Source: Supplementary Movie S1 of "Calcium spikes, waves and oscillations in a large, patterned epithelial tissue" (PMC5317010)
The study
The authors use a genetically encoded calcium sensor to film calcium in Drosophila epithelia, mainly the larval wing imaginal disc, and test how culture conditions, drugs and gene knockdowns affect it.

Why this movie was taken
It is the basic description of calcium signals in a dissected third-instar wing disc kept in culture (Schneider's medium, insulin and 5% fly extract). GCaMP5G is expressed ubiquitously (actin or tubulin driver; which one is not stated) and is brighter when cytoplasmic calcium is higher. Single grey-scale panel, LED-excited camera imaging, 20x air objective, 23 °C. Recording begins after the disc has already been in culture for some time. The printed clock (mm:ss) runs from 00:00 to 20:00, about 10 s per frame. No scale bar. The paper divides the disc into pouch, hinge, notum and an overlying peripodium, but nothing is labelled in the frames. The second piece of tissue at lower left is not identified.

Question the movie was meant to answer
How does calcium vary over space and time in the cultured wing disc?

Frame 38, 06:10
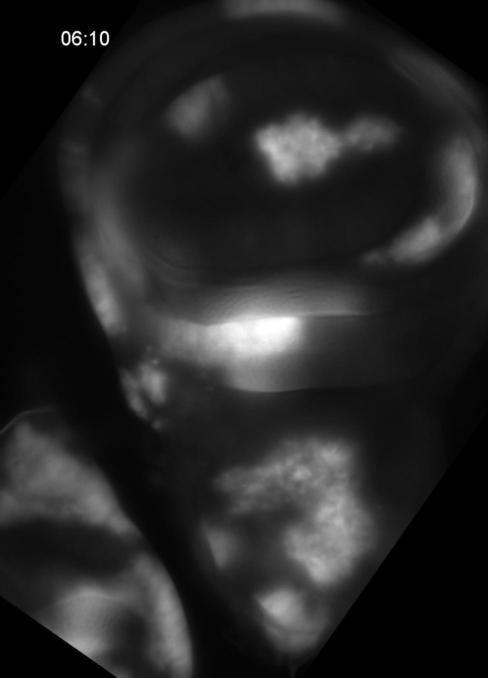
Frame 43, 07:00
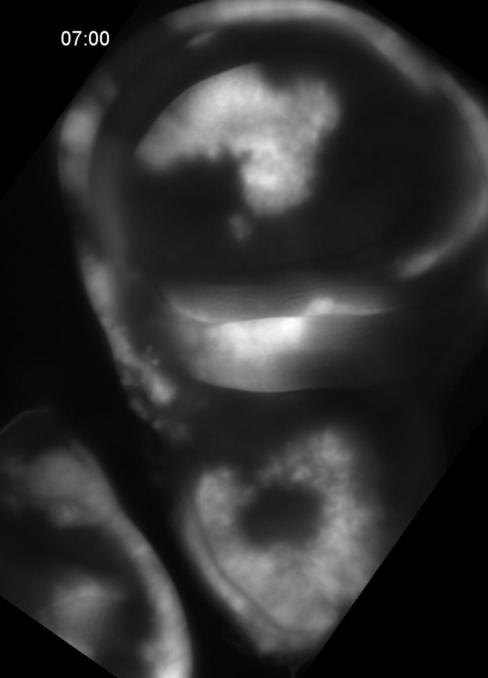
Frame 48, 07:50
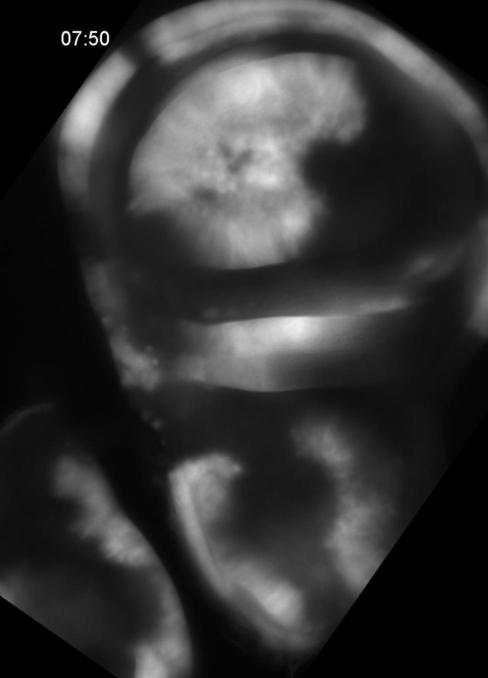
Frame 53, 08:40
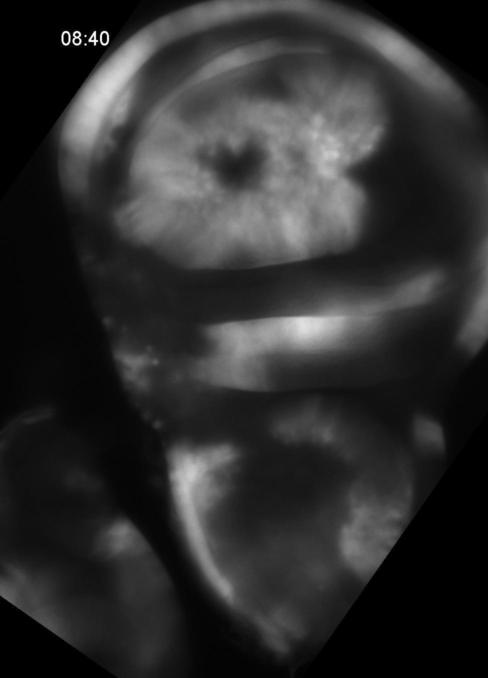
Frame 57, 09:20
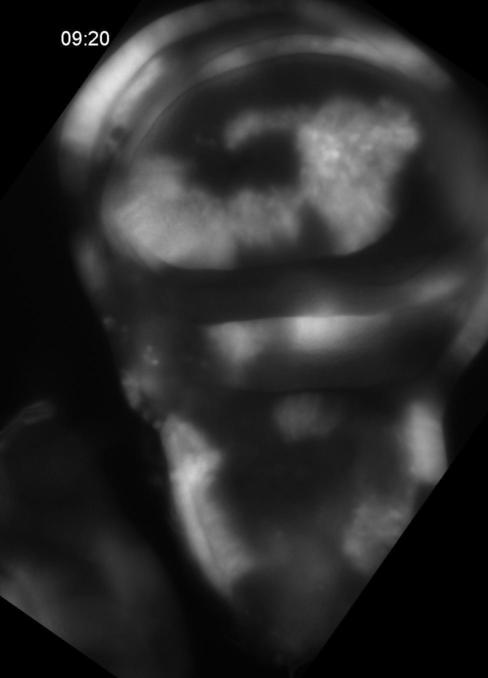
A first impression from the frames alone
Pouch waves seem to escape into the disc edge on alternate rounds (rounds 1 and 3, not round 2). Seen: after round 1, an arm leaves the pouch, curls outside the rim toward the hinge (05:00-06:10), and a long disc-edge arc is then high (06:50-09:20). After round 3 nearly the same sequence returns about 12 min later: arm outside the rim (16:30-18:10), then a long arc (18:50-20:00). Round 2 also reaches this rim (10:20-11:20), but its arch shrinks and vanishes by about 12:20, and no long arc follows. This qualifies my summary, which counted three similar exits. Inference: the disc edge, still active until about 10:20, may have been refractory when wave 2 arrived. That would be 2:1 conduction between a faster pouch and a slower periphery, as known in other excitable media. Two escapes and one failure could be chance, and the edge arc may have its own source.

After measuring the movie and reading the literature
Pouch calcium waves skip some hinge crossings
In one cultured fly wing disc, two of three calcium waves leaving the future wing blade spread widely into the tissue around it and the middle one stalled, but most of the bright arc at the disc edge starts from its own spot, and why the middle wave stalled remains untested.

The wing pouch in this movie makes a large calcium wave about every five and a half minutes. Three reach the far end of the pouch during the recording, and the first reader noticed that the first and third passed into the surrounding tissue while the second did not. The measurement agrees, for three rounds in one disc: newly lit pixels beyond that end number 10,806, 3,973 and 11,576, and the second wave covered 31% of the ground that both others took. The image is steady and barely saturated. The second wave entered the inner rim at normal strength, was already weaker at the middle of the rim, and faded further out.

One part of the description is wrong. The long arc along the top of the disc is not the escaped wave travelling on. In both rounds it lights at its own spot while the path to the arm is still dark, and the two join about a minute later. Only the right-hand edge is continuous with the arm. The spot lights within about ten seconds of the arm's arrival in both rounds, so an unseen link is possible. In the young disc of Movie S4 the edge fires once without a pouch wave.

Why the second wave stalled is untested, since nothing was triggered at set intervals. The ground that refused it had been active a median of 0 and mostly less than 2.3 minutes before, against 4.5-5.5 minutes in the other rounds, and an outside arc had just merged with the wave. Yet within round 2 the ground it did invade had been active just as recently, and blur from the bright pouch may contribute.

Other movies show skipped crossings in three of three discs, but strict alternation in none. In S7b the one skip of four has the shortest recovery, about 2.8 minutes, which fits; S10 has weak crossings after about 4 and 10 minutes of rest and S4 a failure after about 7, which do not. Overall, short recovery accounts for two of five failures. The proposed 2:1 rule is therefore not established, and dropout with distance or chance remains nearly as likely.

The source paper already reports that the hinge fires less often than the pouch (3.3 against 5.1 per hour) and that waves enter it at fold-free ends; Fig 1F plots the missing events. It attributes them to distance. What is left as new is the round-by-round count, the separate start of the top arc, and a weak hint about recovery time: a modest new case of a known kind.

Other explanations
1) The edge arc has its own source, perhaps another layer. Seen for the top arc in 2 of 2 rounds, and S4's edge fires once without the pouch; the paper calls S4's out-of-focus wave peripodial. About 85% for the top arc, 15% for the right-hand segment, which is visibly continuous with the arm. Against: the top spot lit within about 10 s of the arm's arrival in 2 of 2 rounds, so hidden coupling is not excluded.
2) Distance-dependent or random dropout (the paper's account of hinge frequency). For: 3 of 5 failures after 4-10 min of rest; rim_mid already weak in round 2. Against: the two failures with the shortest rests. About 40%.
3) Head-on collision with the inward arc at 09:50-10:20. The merger is seen; inseparable here from refractoriness and included in the 45%.
4) Order by chance: 1 failure in 3 cannot establish alternation. About 35% that the order carries no information; compatible with rival 2.
5) Drift, focus or display artefact: under 3%.

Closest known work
PMC5317010 (source, opened by passages and figures) is nearest: same dropped pouch-to-hinge waves and frequency mismatch; it explains them by distance. Left as new: the round-by-round count in Movie S1, the separate start of the top arc, and a weak hint about recovery time.
PMC4980486 (opened by passages): ex vivo wing disc waves, period 13.9 min, repeated path; my keyword passages gave nothing on hinge skipping.
PMC8601605 (opened by passages): initiator/standby cell model centred on the pouch; no match for 'refract'.
PMC4935945 (abstract only): Wenckebach block in cardiac models; same general mechanism, different tissue.

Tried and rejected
Drift, saturation, frame jumps (none). Matching frame 1 to later frames to score an earlier round (r at most 0.40, inconclusive). Per-pixel quiet gaps as a refractory time: 5th percentile 0.17-0.5 min or so is threshold flicker, so no refractory time is claimed. Recency as a separator of invaded from refused pixels within round 2: failed. Strict 2:1 in S4, S7b, S10: not found. S8 not scored. S7b before about 82 min not scored: sustained high calcium and a display change at about 57 min.

